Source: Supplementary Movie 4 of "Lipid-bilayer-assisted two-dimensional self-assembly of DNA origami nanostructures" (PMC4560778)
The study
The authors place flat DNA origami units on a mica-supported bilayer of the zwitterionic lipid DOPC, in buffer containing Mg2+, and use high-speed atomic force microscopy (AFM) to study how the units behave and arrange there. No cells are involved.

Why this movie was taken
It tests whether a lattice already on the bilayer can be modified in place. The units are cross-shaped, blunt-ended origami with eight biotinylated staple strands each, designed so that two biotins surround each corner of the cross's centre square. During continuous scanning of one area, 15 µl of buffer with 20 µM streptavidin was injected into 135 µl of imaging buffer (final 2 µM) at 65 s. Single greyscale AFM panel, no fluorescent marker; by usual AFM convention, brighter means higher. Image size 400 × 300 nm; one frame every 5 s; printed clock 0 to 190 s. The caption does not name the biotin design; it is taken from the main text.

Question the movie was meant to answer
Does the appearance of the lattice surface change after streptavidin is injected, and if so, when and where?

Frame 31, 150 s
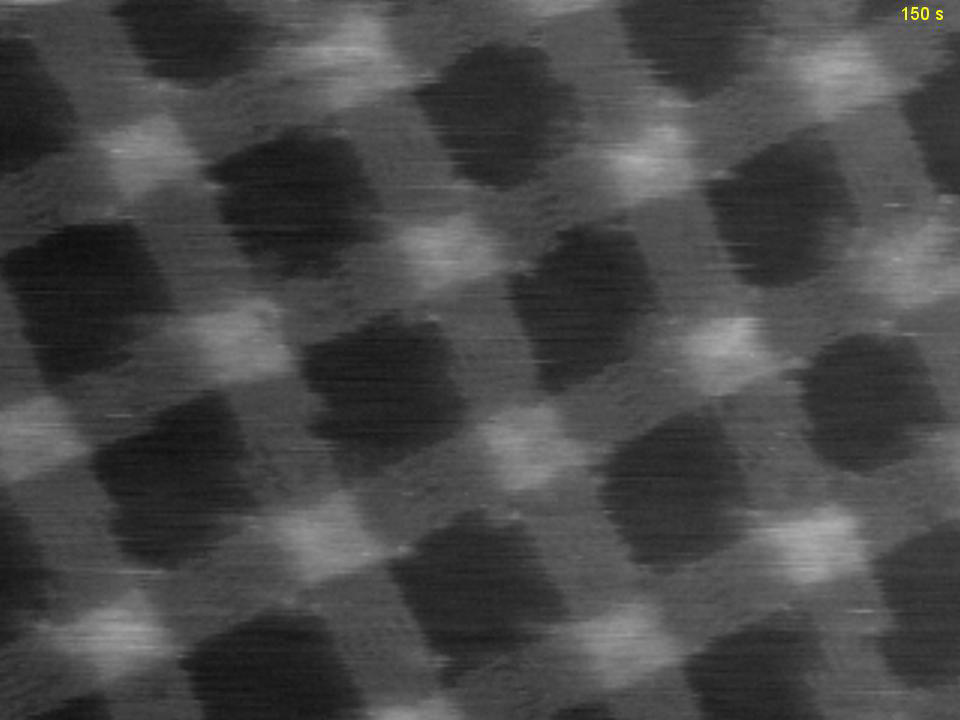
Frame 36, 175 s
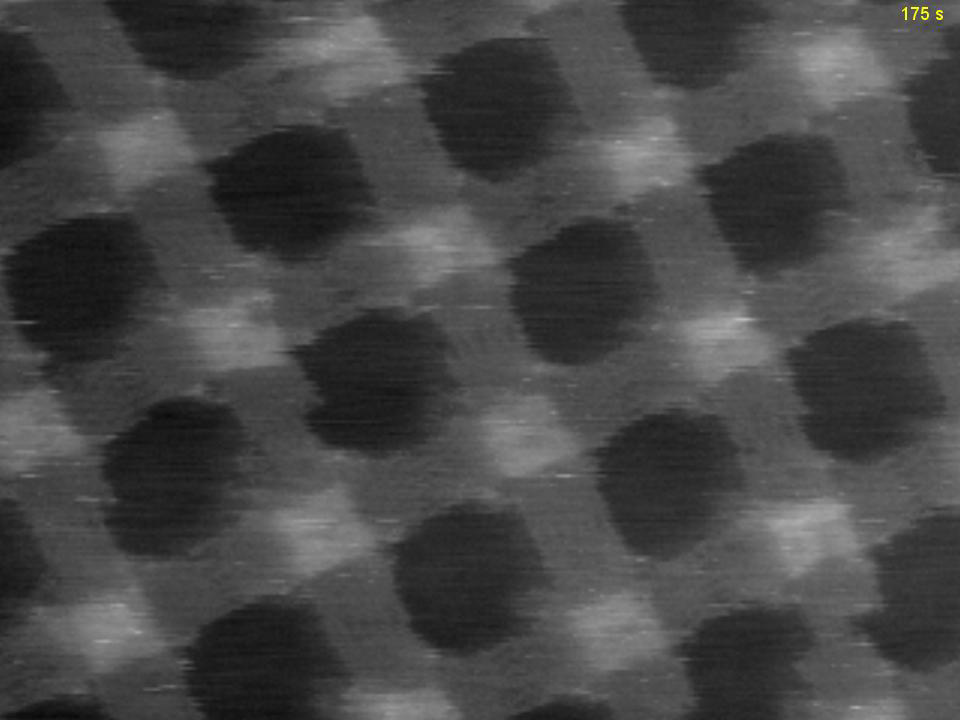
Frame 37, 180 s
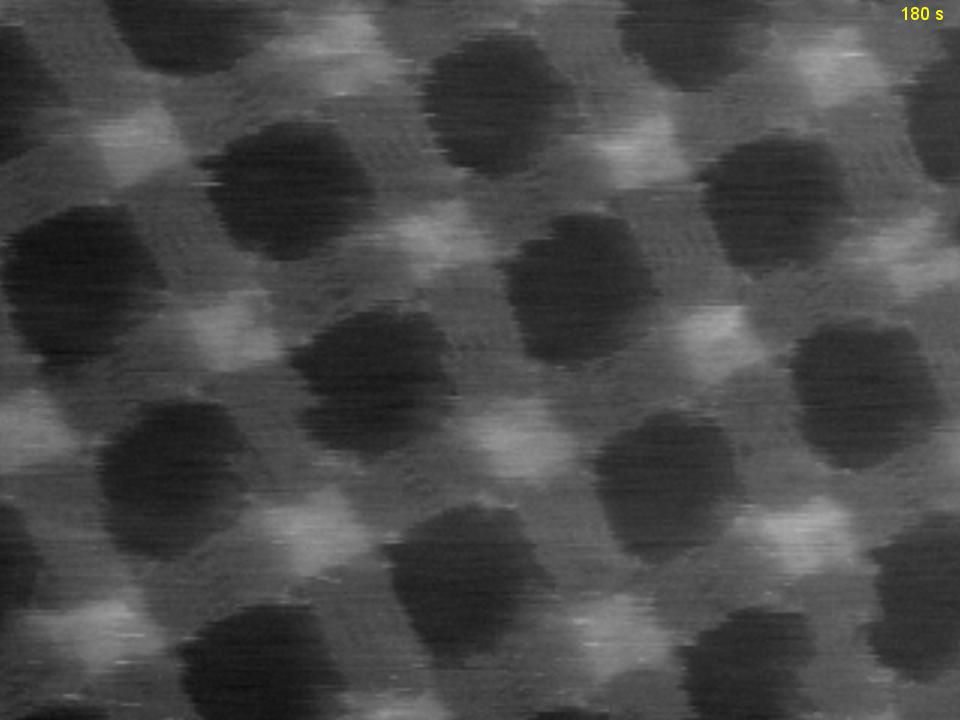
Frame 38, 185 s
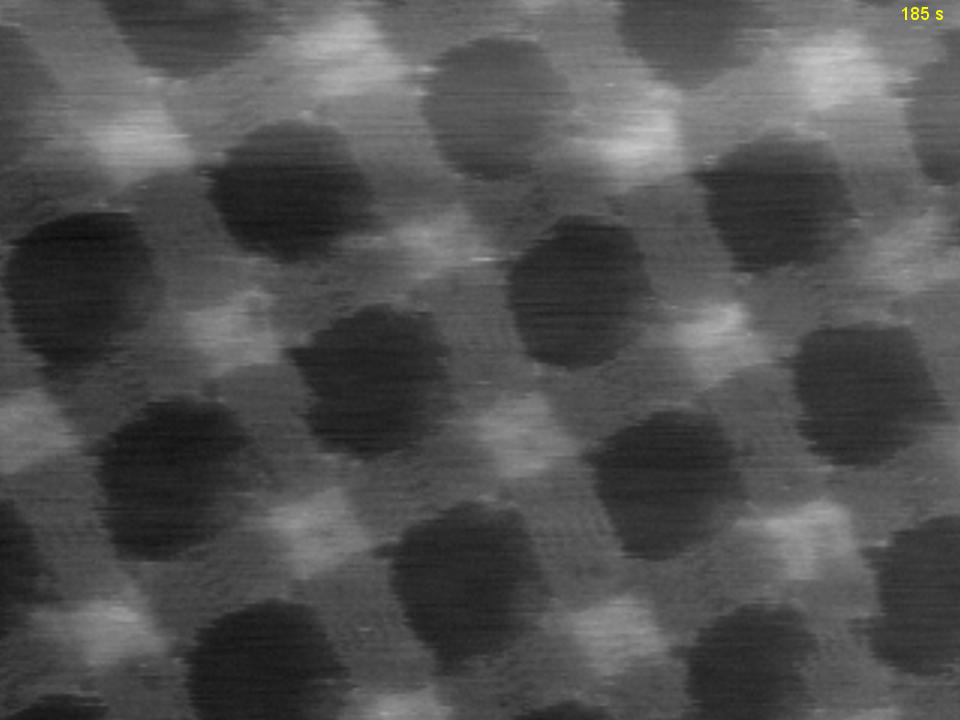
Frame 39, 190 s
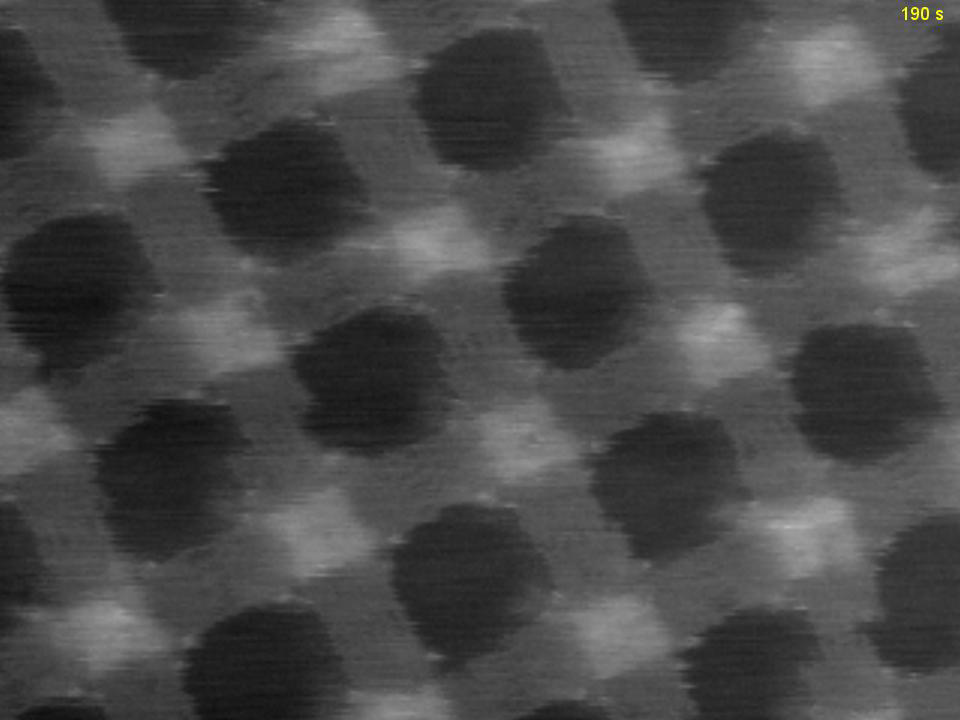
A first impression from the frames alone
Openings change from square to rounded because whole corners fill to about arm height, with no taller protein particle on the centre squares. Seen: most openings are square up to about 130 s, many corners round between about 140 and 160 s, and they stay round to 190 s. Mid-side widths and centre heights do not change (earlier notes). Established: the design puts two biotins around each corner, and a streptavidin tetramer is about 5 nm across, taller than one DNA helix layer. A rigid, upright tetramer should therefore show as a spot standing above the arm. Inference: the protein is probably seated low beside the arm over DOPC, swinging on its tether so the tip averages or pushes it, or it bridges biotins on both arms and pulls flexible DNA across the corner. The fill is smoother than a set of separate particles would be.

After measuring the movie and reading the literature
Bound protein rounds the lattice's square holes
After streptavidin is added, most square holes of one DNA lattice turn round because material collects in their corners at the designed protein-binding sites, standing only a little above the DNA arms, most likely because the protein sits beside the arms and not on top of them.

What is missing comes first: no run here has one biotin per corner, blocked or monovalent streptavidin, or streptavidin on a biotin-free lattice. The event is seen in one movie; its cause is inferred.

A blunt-ended DNA lattice on DOPC has square openings. Streptavidin is injected at 65 s, and mostly between 125 and 160 s the openings become round. In 42 of 52 tracked corners the corner signal steps up; ten do not reach threshold. The diagonal radius of the averaged opening falls by about 7 nm and the side radius by less than 1 nm, taking their ratio from 1.22 to 1.01. Centres and arms keep their height, so a blunter tip is not the reason. With biotins on the arm faces (Movie 3) openings stay square at 1.17 to 1.18, and without added protein Movie 2 is square as well (332 opening views).

The claim that no taller particle appears is not right. Centre squares are bare because no biotins are there; the design puts them on the outer helices of the arms, about 10 nm from each inner corner, with no spacer bases. Maxima at those sites rise from 1.06 to 1.53 arm heights, while unlabelled arm edges barely change, 0.93 to 1.01. The authors mark the same dots, 1185 of 1256 sites.

Why so low? On top of an arm, streptavidin stands 1.23-1.30 arm heights above it (29 spots). Beside the arm, one layer lower, 0.2-0.3 is expected, and 0-0.5 is seen. The reader's low-seated protein is supported, and a 5 nm globule is the wrong yardstick in this imaging.

Why is the pocket filled? This is less clear. Neighbouring streptavidins are known to merge in AFM, and HS-AFM disturbs singly bound ones. But each corner gains 3.6-4.5 Movie 3 spots of volume where two are designed, and a rigid two-particle model fits the volume only with 4 nm particles and misses the flat shape. Timing does not separate the options: the two sites of a corner fill closer together than chance (p = 0.0008), though blur mixes them, and of 14 corners with staggered sites the pocket was full after the first in 6, half full in 2 and barely raised in 6. Bridging is unlikely at about 14 nm without spacers but not excluded.

The nearest paper is the source itself. Fig. 4d-f and Supp. Fig. 8 show round openings with paired dots; Supp. Fig. 6 shows the face design staying square. The finding is the designed binding event. Only the low height and extra corner volume go unremarked in the passages read, and neither is strong evidence of something new.

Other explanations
A. One tetramer bridging both arms, perhaps pulling DNA across the corner: about 10%. For: the two sites of a corner fill closer in time than shuffled ones (mean gap 2.31 vs 3.37 frames, p = 0.0008, 35 corners); of 14 corners whose sites filled at least 3 frames apart, in 6 the pocket barely rose after the first site (28% or less of its final rise) and filled with the second; TR and BL show one central peak. Against: in 6 of those 14 the pocket was essentially full after one site and in 2 about half; masks overlap through blur, which alone gives synchrony; two lobes resolve in TL/BR; sites are about 14 nm apart with no spacer; authors count separate dots. The 6-2-6 split does not decide.
B. True TR/BL versus TL/BR difference from the origami's two-fold symmetry: cannot tell; confounded with fast and slow scan axes (inferred from lattice vectors).
C. Blunter tip or display change: under 3%. Sides, centres and unlabelled arm edges hold.
D. Nonspecific protein in corners: under 5%. Movie 3 at the same protein concentration stays square; authors report no nonspecific bilayer binding.

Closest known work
Nearest: PMC4560778 (source, opened): same event and images; dots counted; shape change and height not discussed. Left over as new: only the measurements of low height and excess corner volume.
PMC12257290 (opened in passages): two streptavidins on sites 6 nm apart appear as one elongated bump with a 2 nm tip, and bidentate binding at 12 nm is judged not possible without bending the DNA. Differs: face sites, mica, dry.
PMC7496922 (opened in passages): HS-AFM tip disrupts singly bound streptavidin on origami; no edge or hole geometry.
PMC11475364 (opened in passages): linker-dependent streptavidin dynamics, including a 0.06 s state; its conventional linker also sits at the staple 5' end, but on a rectangle.
PMC9268156 (opened in passages): review; streptavidin as label, tiles fill cavities.

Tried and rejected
Blunt tip (sides and unlabelled edges constant). Frame 17 disturbance (reverses). Lattice strain: cell 92 x 89 nm before, 92 x 88 nm after, within scan drift. Whole-frame subtraction of the main movie left edge artefacts; lattice averaging used instead. First Movie 3 spot detector picked up lattice edges; replaced by difference spots. Rigid dilation model: matches volume only with 4 nm particles and misses the shape. My earlier statement that the pocket 'mostly' filled after the first site was too strong: 6 full, 2 half, 6 barely, of 14. Site synchrony is significant but not independent of blur. Movie 1 could not be measured and the outline measure failed on Movie 3.

